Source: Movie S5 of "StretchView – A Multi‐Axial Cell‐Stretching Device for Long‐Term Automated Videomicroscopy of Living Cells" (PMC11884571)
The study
The authors build a vacuum-driven silicone (PDMS) device that cyclically stretches a thin membrane carrying cells while they are imaged automatically, and test it on monolayers of MDCK (dog kidney epithelial) cells.

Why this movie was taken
It is the radial-stretch recording in a set that also has unstretched and uniaxially stretched monolayers. Cells expressing E-cadherin-RFP, a cell-cell adhesion protein, sit on a collagen I-coated membrane under 5% radial (equal in all directions) cyclic stretch, period 20 s (10 s stretched, 10 s relaxed). Left: phase contrast, with clock in hours and 50 µm scale bar. Right: background-subtracted E-cadherin epifluorescence in false colour (dark blue low, yellow high; colour bar 20 to 150). Inset: E-cadherin intensity summed over the image, relative to the start, against time. The clock runs from 0 to 6 h; 433 frames, so about 50 s apart. Whether frames show the relaxed or stretched state is not certain.

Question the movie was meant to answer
What happens to the amount and location of E-cadherin signal, and to the cells, during cyclic radial stretch?

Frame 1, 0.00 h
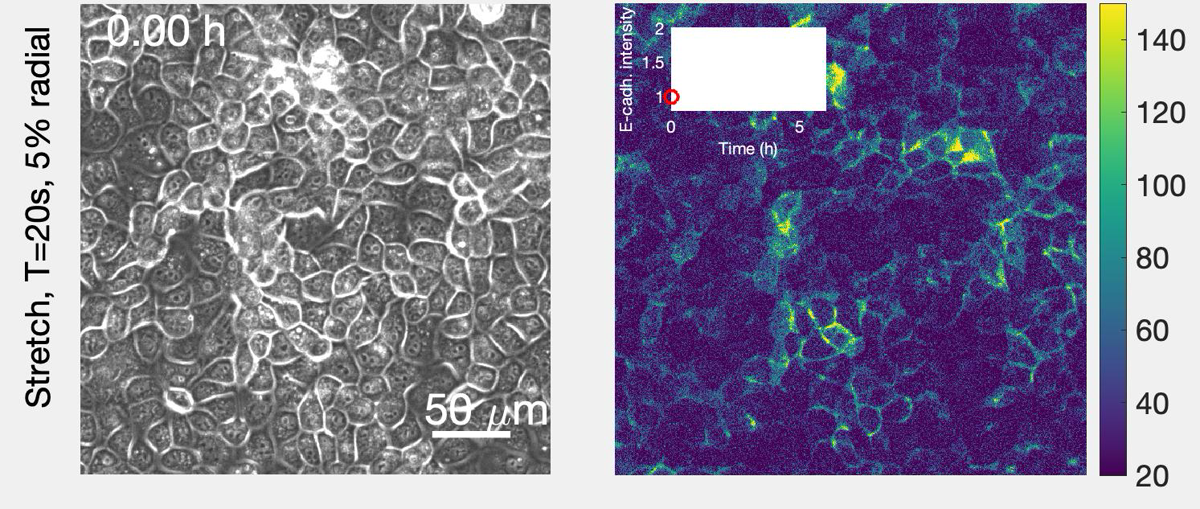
These MDCK kidney cells form an epithelial sheet, gripping collagen I below through integrins and one another through E-cadherin. E-cadherin's outer domains bind those of neighbouring cells, while its tail connects through β- and α-catenin to contractile actomyosin, so junctions both carry and sense tension. In other work, pulling on these complexes unfolds α-catenin and recruits vinculin, reinforcing adhesion. Radial stretch lengthens the sheet equally in all directions, so cells cannot escape the strain by turning to another axis. The experiment asks whether repeated cycles make the cells build up, lose or move E-cadherin.

At the start the cells are packed into a nearly continuous cobblestone of polygons, most with a visible nucleus and nucleoli. Thick, phase-bright borders suggest domed cells with steep edges, whereas smooth, dark patches between some neighbours are probably small gaps or very thin lamellae, so the sheet may not be fully sealed. The bright, refractile cluster lying over part of the sheet is probably rounded or dying cells.

E-cadherin-RFP outlines contacts in scattered groups of cells, and a few also have a broad signal across the cell body. Many neighbours with clear borders are dim, which more likely reflects uneven reporter expression than missing junctions. Total intensity is 1 by definition, the baseline for what follows.

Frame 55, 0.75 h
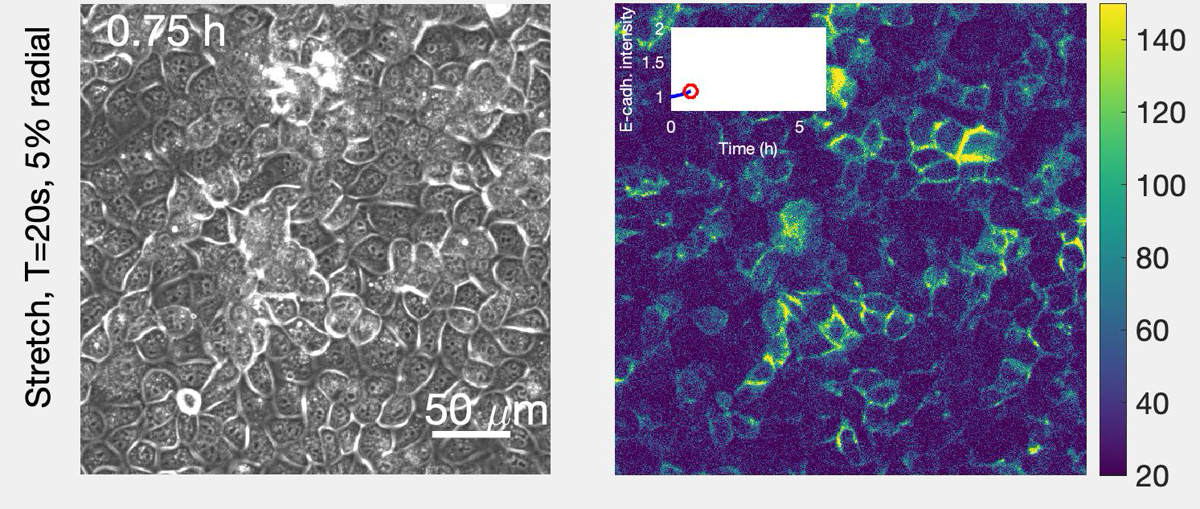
The sheet has gone through about 135 stretch cycles without tearing in this field, while its cells flatten and E-cadherin becomes more concentrated at some contacts. Many thick, bright borders thin or break up, as expected if domed cells lower their steep edges and spread, though a focus drift in the first half hour could contribute. Nuclei now show clearly inside the dark patches, so these are at least partly thin, spread cells rather than gaps. The central group stays raised and granular with scalloped edges. Below it, one oval cell that was already a bright ring at the start thickens as its dark centre narrows, probably on its way to dying or being extruded.

Summed E-cadherin-RFP climbs gradually to about 1.1. The gain is clearest where reporter was already strong, with several patchy contacts becoming continuous lines. Because moving existing protein would not by itself raise the total, cells may also be delivering more E-cadherin or removing less. Ordinary junction maturation could do this too, but in the study's unstretched companion recording the total stays level, which favours stretch as the driver.

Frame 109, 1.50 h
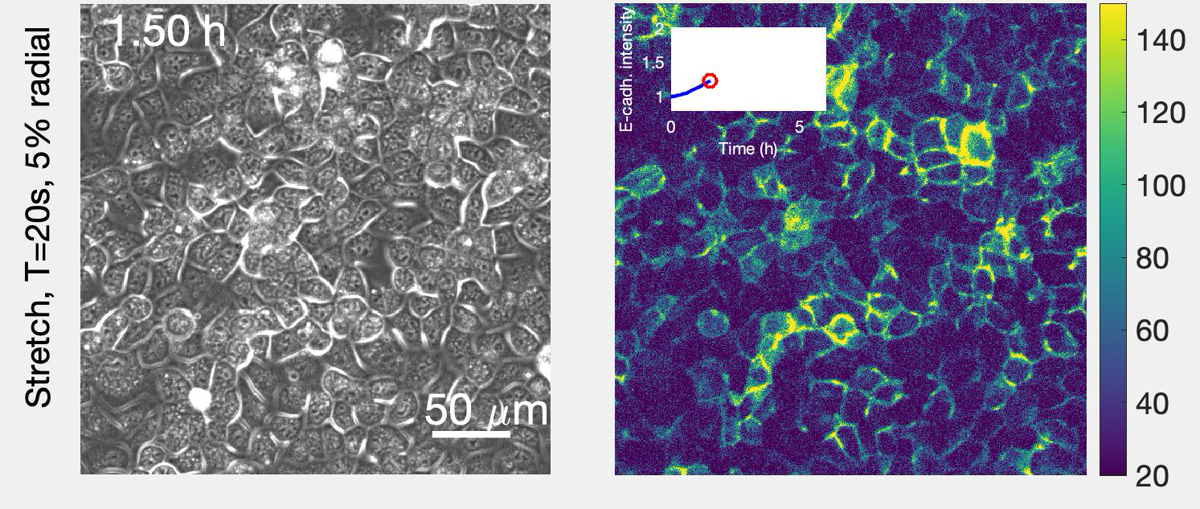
The stretched cells keep gaining E-cadherin, now across much more of the sheet. After about 270 cycles the summed signal reaches roughly 1.2, rising nearly twice as fast as in the first 45 minutes. Many formerly dim cells now show connected outlines, and the strongest contacts have also thickened, with one cell nearly ringed. Fixed differences in reporter expression therefore cannot alone explain the early dimness: these cells have either moved reporter to their borders or made more of it. Tension-stabilised cadherin clusters that are endocytosed less, together with continued delivery, would probably fit.

The sheet is also remodelling. Right of the raised central group, cells draw apart after about 1 h, leaving a smooth, nucleus-free patch that narrows by 1.5 h, probably a small gap or thin lamella that neighbours are covering. Many borders remain thick and bright, so the earlier flattening was not sustained across the sheet. The oval, bright-ringed cell has condensed into a compact refractile body, strengthening the case that it is dying, but it has not detached. A short way above it, another cell rounds up very differently: it stays grey and granular and becomes evenly ringed by E-cadherin by about 1.4 h, which looks more like a cell preparing to divide while still attached.

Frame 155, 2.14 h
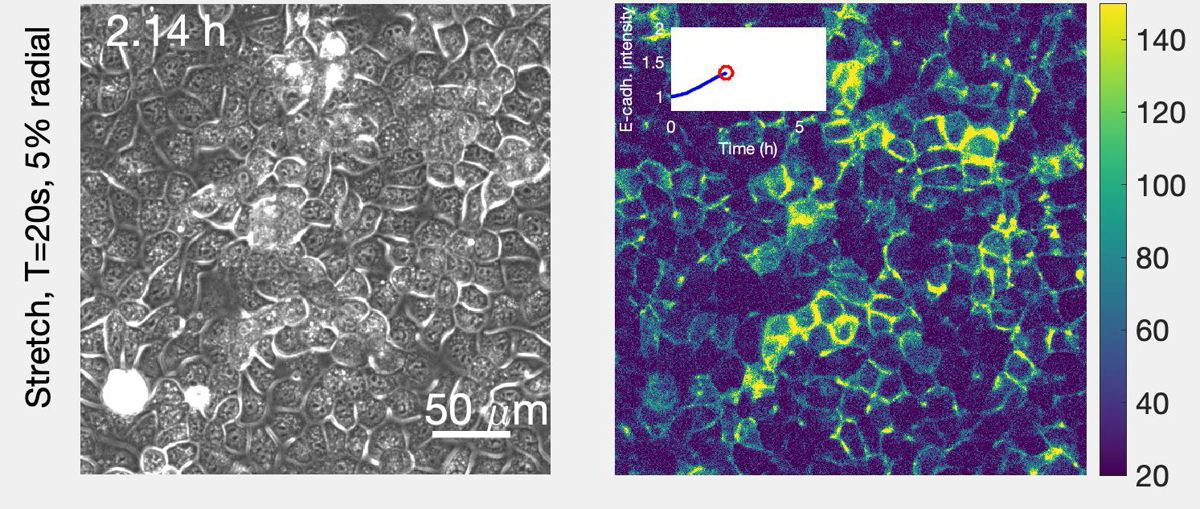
The sheet is now both replacing and losing cells while it keeps accumulating E-cadherin: by about 385 cycles the summed signal reaches roughly 1.35, a nearly steady climb since 1.5 h. Dim cells toward the left gain clearer outlines, while the curved chain of strong expressers gathers into a broader cluster with thicker contacts. Continued delivery, slower removal, or both probably sustain the rise.

Two cells that had rounded up with an even ring of E-cadherin divide. One at the left edge of the field, ringed from about 1.6 h, cleaves between 1.9 and 2.0 h; the one ringed near the small condensed body cleaves at about 2.05 to 2.1 h. Each leaves two cells, outlined in E-cadherin, meeting at a new steep phase-bright border. Keeping E-cadherin around the mother probably lets it round up and split without breaking the sheet.

Death takes the opposite form. At about 1.6 h a large granular cell already in the sheet gains a bright rim and turns wholly refractile within two to three minutes, then stays in place. It condenses where it stood, so it is not a floating cell that settled; neighbours pointing toward it would fit the start of extrusion. The dark, smooth area between the raised group and the chain meanwhile widens from about 1.9 h, suggesting thinner cells or a small opening as neighbours pull together.

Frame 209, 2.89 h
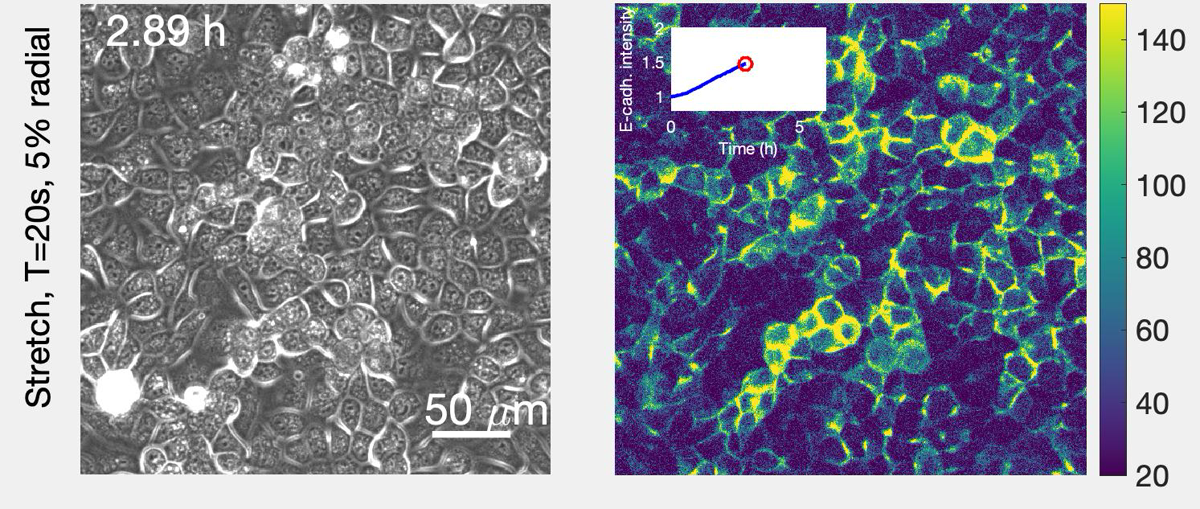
The sheet is now concentrating E-cadherin in cohesive, rounded cell clusters while still adding to the total, which reaches about 1.5 after some 520 cycles. The near-constant climb since 1.5 h suggests that supply keeps exceeding removal, with no balance reached yet.

The curved chain of strong expressers tightens between about 2.4 and 2.6 h. Its cells become plump and are ringed by thick, nearly continuous E-cadherin, while the cluster's outer edge turns scalloped and steep. Strong adhesion combined with actomyosin contraction would probably round them up this way, although taller cells also stack more junctional signal along the light path. Dimmer neighbours beside the chain swell into a similar domed group.

Between the chain and the raised group, the smooth, nucleus-free area reaches its largest extent, a few hundred square micrometres, at about 2.5 h and then shrinks somewhat as long borders slant across it toward the chain. Neighbours have probably parted there, leaving a very thin lamella or a small gap that carries almost no E-cadherin, but it does not tear further. Both refractile bodies stay put, so neither dying cell has been shed.

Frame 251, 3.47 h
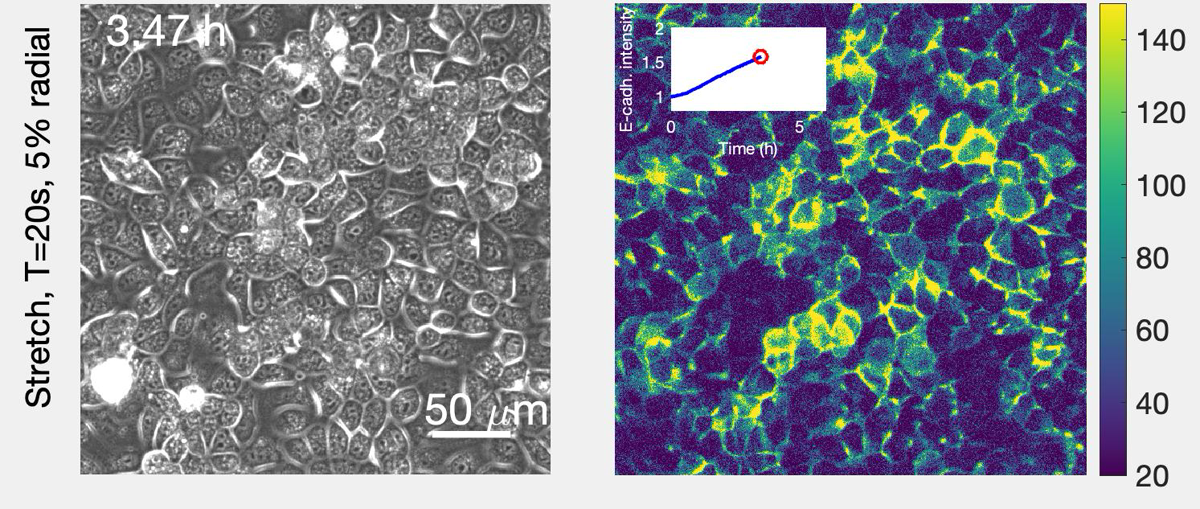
The sheet is still adding E-cadherin as its clusters rearrange: the summed signal reaches about 1.6 after some 625 cycles, with no clear plateau. The upper cells of the strong-expressing chain pack into a compact knot, and signal now fills their bodies as well as their contacts. That could be internal E-cadherin, or side membranes of domed, overlapping cells seen face-on. The lower end of the chain loses its thick, continuous outlines, so strong contacts are not permanent. The raised central group gains a bright ring, and rounded cells farther left brighten too.

Cell division continues. Beyond the domed group beside the knot, a rounded cell with only a faint E-cadherin ring splits at about 3.2 h into two cells that meet at a new steep border, so division is not confined to strong expressers. Well to the right of the raised group, another cell rounds up and becomes evenly ringed by 3.4 h.

Above the chain, the smooth, nucleus-free patch persists at about its earlier size while the long borders beside it bow outward at 3.1 to 3.2 h. It still carries almost no E-cadherin. Contraction by the flanking clusters, with stretch adding load, could hold it open. Cell-cell adhesion is thus rising overall while the sheet stays thin or open locally.

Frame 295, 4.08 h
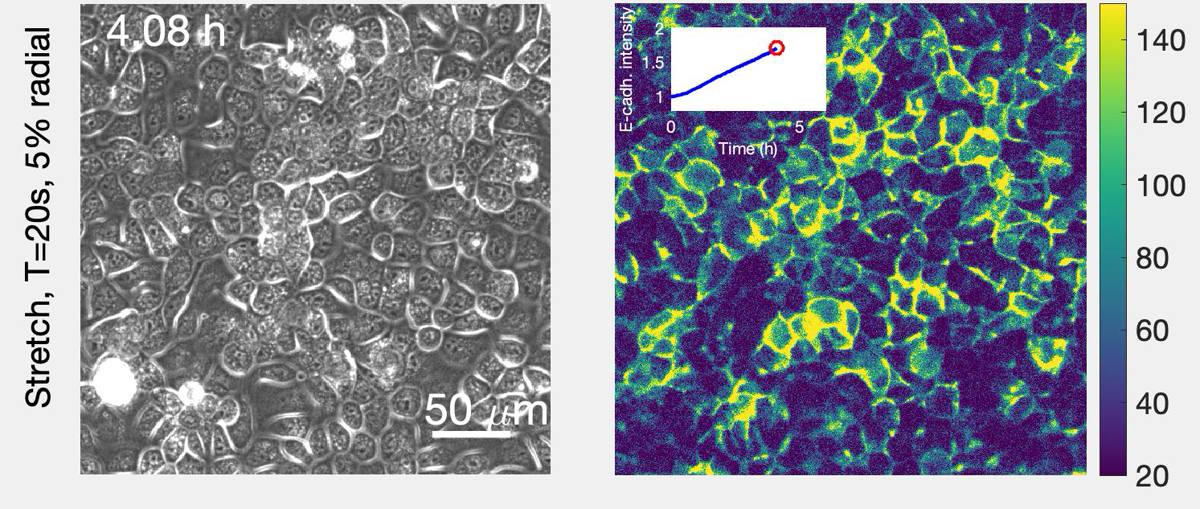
The sheet keeps gaining E-cadherin, now by thickening contacts well beyond the strong-expressing knot: the summed signal reaches about 1.7 after some 735 cycles, with no plateau. Above the raised central group, star-like contacts brighten by about 3.7 h and become thick outlines around several cells. Below these cells, short phase-bright borders join into one long, steep edge. Neighbours may be contracting together along a shared actomyosin cable, but actin is not labelled. The knot stays compact, and the chain's lower end regains signal around 3.9 h, so its earlier loss was temporary remodelling.

Division goes on inside this strengthening sheet. The ringed cell to the right of the raised group cleaves at about 3.55 h, and one to its left, ringed from about 3.5 h, pinches at about 3.8 h and is probably dividing too.

The smooth patch above the knot shrinks until about 3.7 h, reopens with an angular outline by about 3.9 h, then narrows again as a long border slants across it. Neighbours are probably spreading in to cover it between pulls, so this is not a progressive tear. E-cadherin there stays low, fitting a thin lamella or young contacts. Both refractile bodies remain, again without proof of extrusion.

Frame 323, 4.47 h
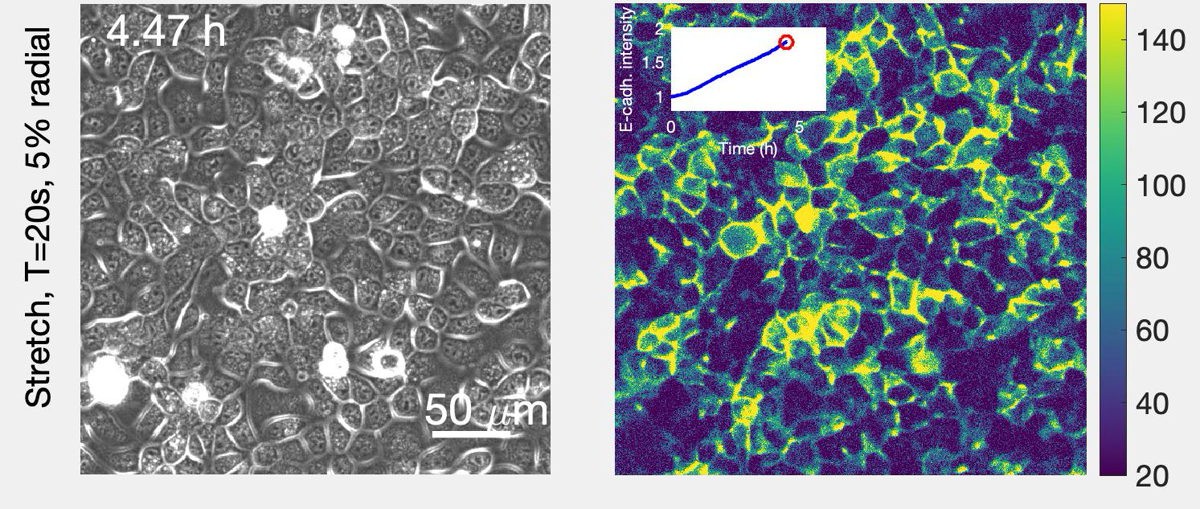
The sheet now loses several cells in quick succession while the rest build E-cadherin faster: the summed signal reaches about 1.8 after some 805 cycles, and since about 3.8 h it has climbed by roughly 0.23 per hour instead of 0.18. In the raised central group, a granular cell turns refractile by 4.15 h and shrinks into a compact body by about 4.3 h. Near the knot, two touching bright rings appear at about 4.17 h and fuse into a two-lobed body by 4.28 h, so this may be one cell or two neighbours. Beside it, a cell that had stayed round and full of E-cadherin signal for about an hour becomes a bright ring after 4.40 h.

All condense in place over minutes, so these are not settled floaters. Their granularity and lobing favour apoptosis with extrusion over mitotic rounding, but none leaves the sheet. Borders fan around the lower bodies, as expected if neighbours draw in to seal beneath them, and no hole opens. Crowding probably contributes.

E-cadherin signal fills the condensing central cell, probably because its membrane is packed into a small volume. Since the total was already climbing, these cells cannot explain the overall rise. At the same time, an E-cadherin-ringed cell up and to the left of the central group divides at about 4.3 h.

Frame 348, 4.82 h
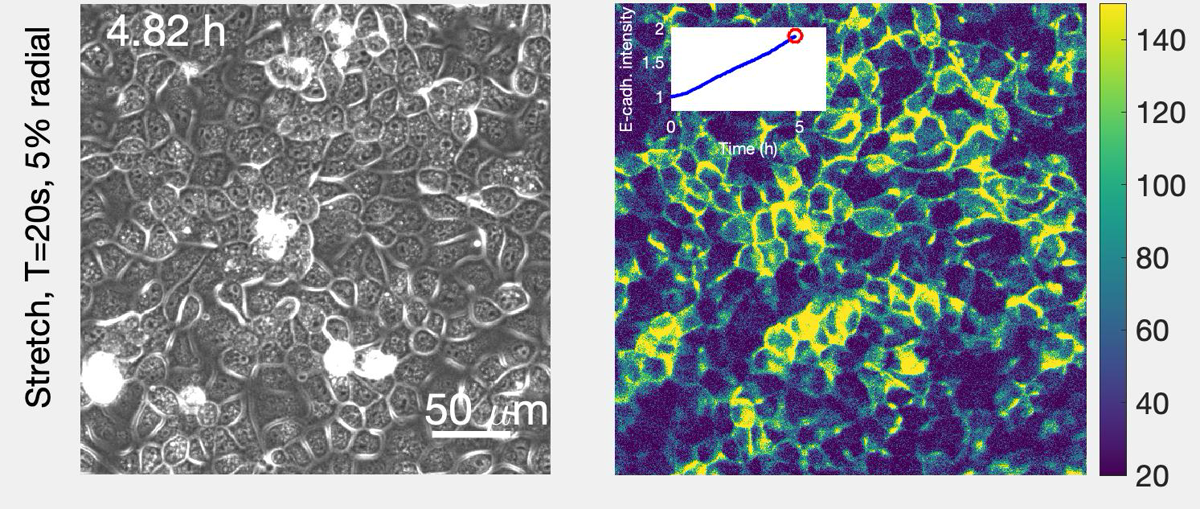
The sheet keeps replacing cells as well as losing them. Left of the condensed central cell, a round cell evenly ringed by E-cadherin divides: it stays round at 4.53 h, is notched by 4.58 h, and forms two lobes by 4.64 h. Two rounded daughters then settle against their neighbours with E-cadherin-lined borders. The mother kept E-cadherin around its edge, so it probably stayed attached throughout division, as the earlier mothers here did; not every epithelium does this, and pseudostratified fly cells lower E-cadherin as they round up (PMC7132200).

The condensed central cell instead breaks into irregular, refractile lobes, and its compact E-cadherin signal disperses from about 4.58 h, strengthening the case for apoptosis. Neighbours with strong contacts remain packed around it and no hole opens, although debris stays in place. Near the knot, the ring-shaped cell collapses into a refractile clump by 4.71 h, more consistent with death than division.

Summed signal nears 1.9 after some 870 cycles, at about the same faster slope, so junctional accumulation continues through this turnover.

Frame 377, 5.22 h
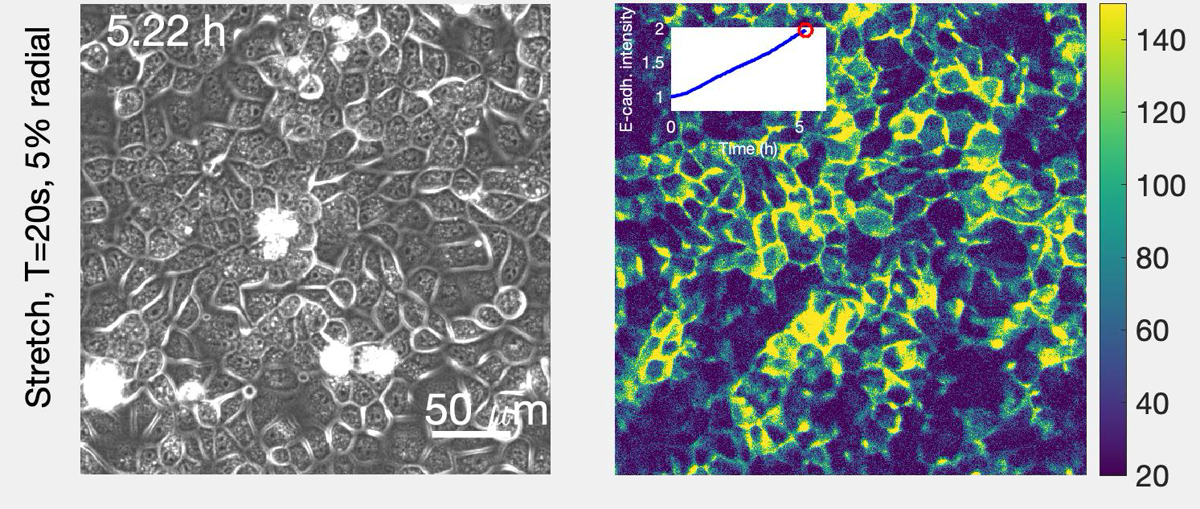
The sheet has now nearly doubled its E-cadherin-RFP signal, to just under 2.0 after about 940 cycles, and the near-straight climb still shows no balance between supply and removal. The gain remains uneven. Below the strong-expressing knot, blotchy signal resolves into several connected cell outlines, so the chain's lower end is rebuilding contacts. Beside the knot, contacts that outlined separate cells draw into a compact, star-shaped focus by about 5.08 h, probably because neighbours contract toward a shared point. Nearby broad, thin cells stay poor in E-cadherin.

Dying cells are being dismantled rather than recovering. The central body becomes a cluster of rounded lobes by 4.96 h, resembling apoptotic blebs, while surrounding contacts hold. Near the knot, the strong patch over the last cell to condense breaks up and fades, especially after 5.15 h, as the central cell's signal did earlier. Both refractile remnants remain, so complete extrusion is still unproven, but neighbours show no lasting hole around them.

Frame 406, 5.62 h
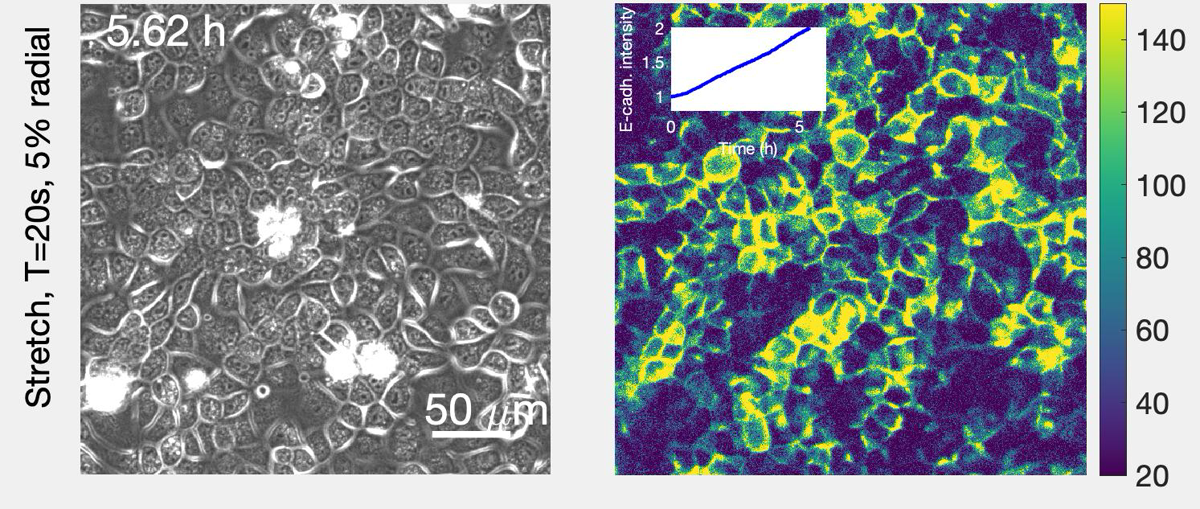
The sheet has now about doubled its E-cadherin-RFP after some 1,010 cycles: the curve reaches about 2 and leaves the top of its axis near 5.36 h, so its exact value can no longer be read. The cells themselves still brighten slightly up to 5.62 h, so supply still exceeds removal.

Above and to the left of the dead central cell, a cell rounds up between about 5.42 and 5.62 h and becomes evenly ringed by E-cadherin, with a granular body in phase contrast. Another, nearly above that dead cell, does so slightly earlier, and a third just to its right is rounded and ringed by about 5.5 h. All resemble the mothers that divided earlier, so they are probably entering mitosis while still attached, but none has divided yet.

Contacts below the dead cell shorten and thicken into a ladder-like cluster, while a cell at the chain's lower end rounds into a clearly ringed oval, probably another cell entering mitosis. Between them, phase borders still enclose cells despite weak E-cadherin, so this region is largely covered by low-signal cells rather than open. The refractile remnants persist.

